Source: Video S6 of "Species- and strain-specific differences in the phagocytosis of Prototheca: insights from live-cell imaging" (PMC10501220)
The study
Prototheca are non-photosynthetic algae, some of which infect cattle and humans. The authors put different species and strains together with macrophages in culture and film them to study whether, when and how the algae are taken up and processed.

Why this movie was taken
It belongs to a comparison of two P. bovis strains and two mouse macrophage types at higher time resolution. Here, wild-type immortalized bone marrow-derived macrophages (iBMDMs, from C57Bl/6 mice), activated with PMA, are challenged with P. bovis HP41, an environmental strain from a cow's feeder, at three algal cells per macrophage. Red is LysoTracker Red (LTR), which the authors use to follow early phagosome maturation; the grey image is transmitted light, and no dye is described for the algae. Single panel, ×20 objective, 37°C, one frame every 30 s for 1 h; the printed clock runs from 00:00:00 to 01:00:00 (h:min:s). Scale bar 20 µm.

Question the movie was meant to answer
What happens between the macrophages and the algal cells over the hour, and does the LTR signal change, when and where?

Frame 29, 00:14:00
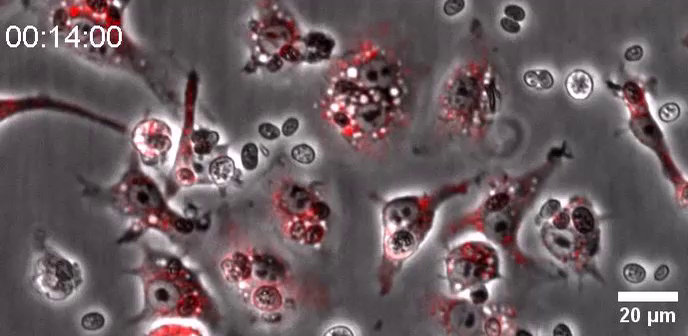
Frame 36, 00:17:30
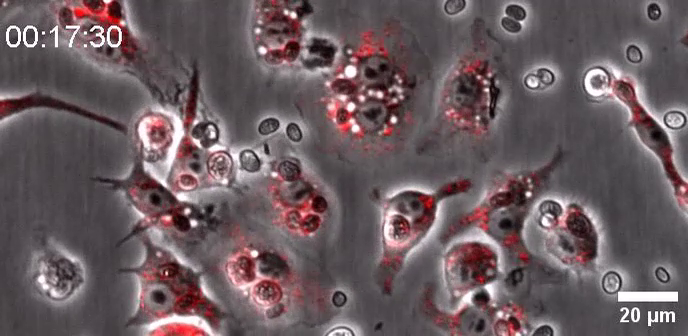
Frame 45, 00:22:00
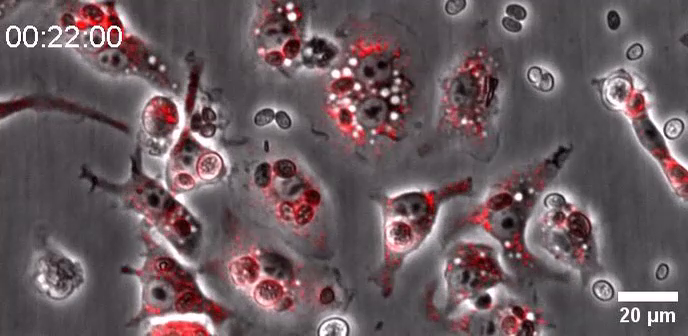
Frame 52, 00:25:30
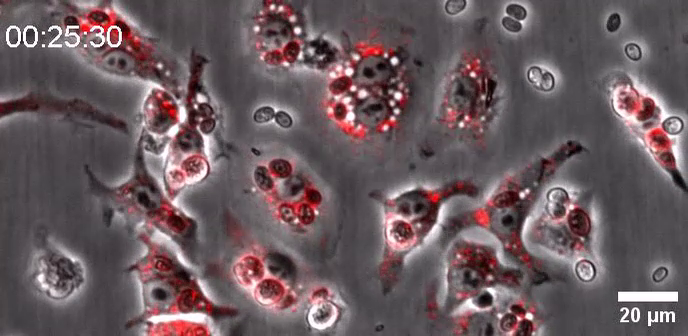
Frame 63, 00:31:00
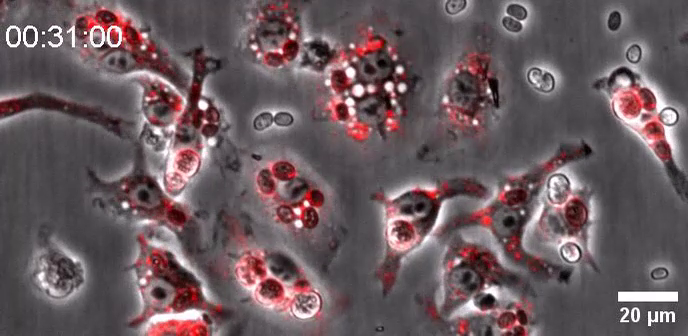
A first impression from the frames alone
Two algae change host macrophage: lose LTR in the first cell, are taken over by a neighbour, then become LTR-labelled again. Frames: two algae covered by the tail-retracting cell gain LTR, then turn grey (one by 14:00, the other mostly by 24:00). They appear as a halo-edged pair at that cell's border until the branched cell's cytoplasm and LTR granules surround them at about 40:00-43:00. They lie inside the branched cell with LTR around them by 53:30-54:30. Known: expulsion with re-uptake and direct macrophage-to-macrophage transfer are described for Cryptococcus. Inference: the same may happen with Prototheca within one hour. The LTR loss comes many minutes before the neighbour's contact, which favours expulsion or never-completed closure over direct transfer. Unresolved: whether the pair was ever sealed in the first cell.

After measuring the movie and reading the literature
Algae slip from one macrophage, enter another
In one filmed event, two Prototheca cells that a macrophage had briefly covered slipped back to its edge, and were later engulfed by the neighbouring macrophage, where they took up an acid-sensing dye for about seven minutes and then abruptly lost it.

A macrophage that has covered a particle has not necessarily swallowed it, and one event in this movie shows the difference. The decisive test, whether the first covering was ever sealed, cannot be made from a single plane without an exposure dye.

Two adjacent algae are covered by the lower-right macrophage from about 8 min, turn weakly red at 11-12 min, and by 14-15 min have slid past the cell outline. Their red then matches free algae in the field. A third alga taken by the same cell is kept and becomes strongly red. It too dipped at 13:30-14:30, so the dye loss alone would not prove exit; the change of position does. Drift and overall red are steady, although a small refocus coincides with the lower alga's last step.

For about 25 minutes the pair sits at the border of the first cell. The lower alga regains some red, so part of it may have been wrapped again. The neighbour then reaches the pair, wraps it at 40-44 min and carries it inside. Some 8-12 min after wrapping both become red together, to the level of retained algae, in line with the paper's mean closure plus LTR time. The observation is confirmed: one event, two algae, one movie.

I favour an abandoned or barely closed uptake (about 65%) over expulsion from a sealed phagosome (about 20%). The first red was half as strong as later and no stronger than on the third alga while half covered. Against this, the third alga was also weak then and yet was kept. Direct cell-to-cell transfer is very unlikely given the long stay outside.

The first reader missed a further event: in the last frames both algae lose red together while an older alga in the same cell keeps it. One shared compartment may have leaked or reopened; the film ends too soon to say. Sudden probe loss on phagosome permeabilisation is known for Cryptococcus.

The paper's text and Fig. 3 neither report nor plot release or host change; Fig. 6 and S4 were judged by legend only. Five other movies gave no repeat at coarse sampling, one of them uninformative. Cryptococcus dragotcytosis, lateral transfer and Candida partial engulfment followed by another macrophage are the precedents. What is left as new is one instance in an alga, and a caution: algae counted as taken up at any time may later leave or change host.

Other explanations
1. Non-lytic expulsion from a sealed phagosome, then re-uptake (about 20%). For: both algae lay beside the nucleus with red at fr 23-25, exit is directional (fr 28-31), and C shows that a kept alga can also be weak at that time. Against: short stay and low red.
2. Pair stayed partly wrapped by the first cell all along and was pulled off by the neighbour (about 8%). For: B's partial red at fr 44-48 and 63-69. Against: free-alga readings of both at fr 32-36 and position outside the outline at fr 30-31.
3. Direct macrophage-to-macrophage transfer (about 3%). Against: about 25 min at the border before the neighbour wraps them.
4. Focus, drift, bleaching or display (about 3%). Against: a check. For: focus step at fr 31-32, local brightness change at fr 24-25. Cannot explain the change of position or host.
5. Different algae (below 1%): continuous track, no free alga nearby.
Late LTR loss: permeabilisation, reopening to the surface, or fusion with a neutral vacuole; not separable from the last frames. A ruffle and vesicle appear beside A at fr 118-121.

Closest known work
Nearest: PMC9302974 (opened, passages): Cryptococcus dragotcytosis, sequential exocytosis and phagocytosis between adjacent macrophages. Same: leave one cell, enter the next. Differs: fungus, established infection assessed around 24 h, exit from acid phagosomes.
PMC3430864 (opened in full): Candida non-lytic expulsion in J774 cells with LTR; also partial engulfment, retraction, and engulfment of the exposed part by another macrophage. Nearest to an aborted uptake followed by another host; differs in being hyphal.
PMC1976318 (opened, passages): direct lateral transfer of Cryptococcus, within about 10 min of membrane fusion, 4 events in 177 human macrophages, often followed by expulsion. Differs: no long stay at the border.
PMC1988836 (opened, passages): the same kind of transfer.
PMC2920849 (opened, passages): sudden dextran loss on phagosome permeabilisation and on expulsion; nearest to the late LTR loss.
PMC12153285 (opened, passages): later Prototheca live imaging with LTR; word search for expulsion, exocytosis, transfer, escape gave no match.
PMC6746390 (listing only): conidial shuttling from neutrophils to macrophages.
Left as new: one instance in a pathogenic alga, within an hour, and the synchronous late LTR loss of two algae. Searches 18 and 25 found no Prototheca report.

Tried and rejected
Global red dip, drift or refocus as sole cause: rejected for the change of position and host, not fully for the exact frame of each first loss. Mistaken identity: rejected. Repeats in S1, S2, S3, S5, S10: none clear. Other LTR losses: a large right-edge alga in this movie goes from one red body to several grey bodies at fr 71-75, which looks like sporangium opening; in S1 the upper-left macrophage loses red at about 52-56 min with vacuolation, which looks like host-cell breakdown. With C's dip at fr 28-30, these show LTR loss alone is not evidence of expulsion. Alga D, bright and attached to the first cell, reads disc 0.5 but ring up to 19: a red rim can be borrowed; D's disc is partly saturated, so it is a weak control for the disc value.

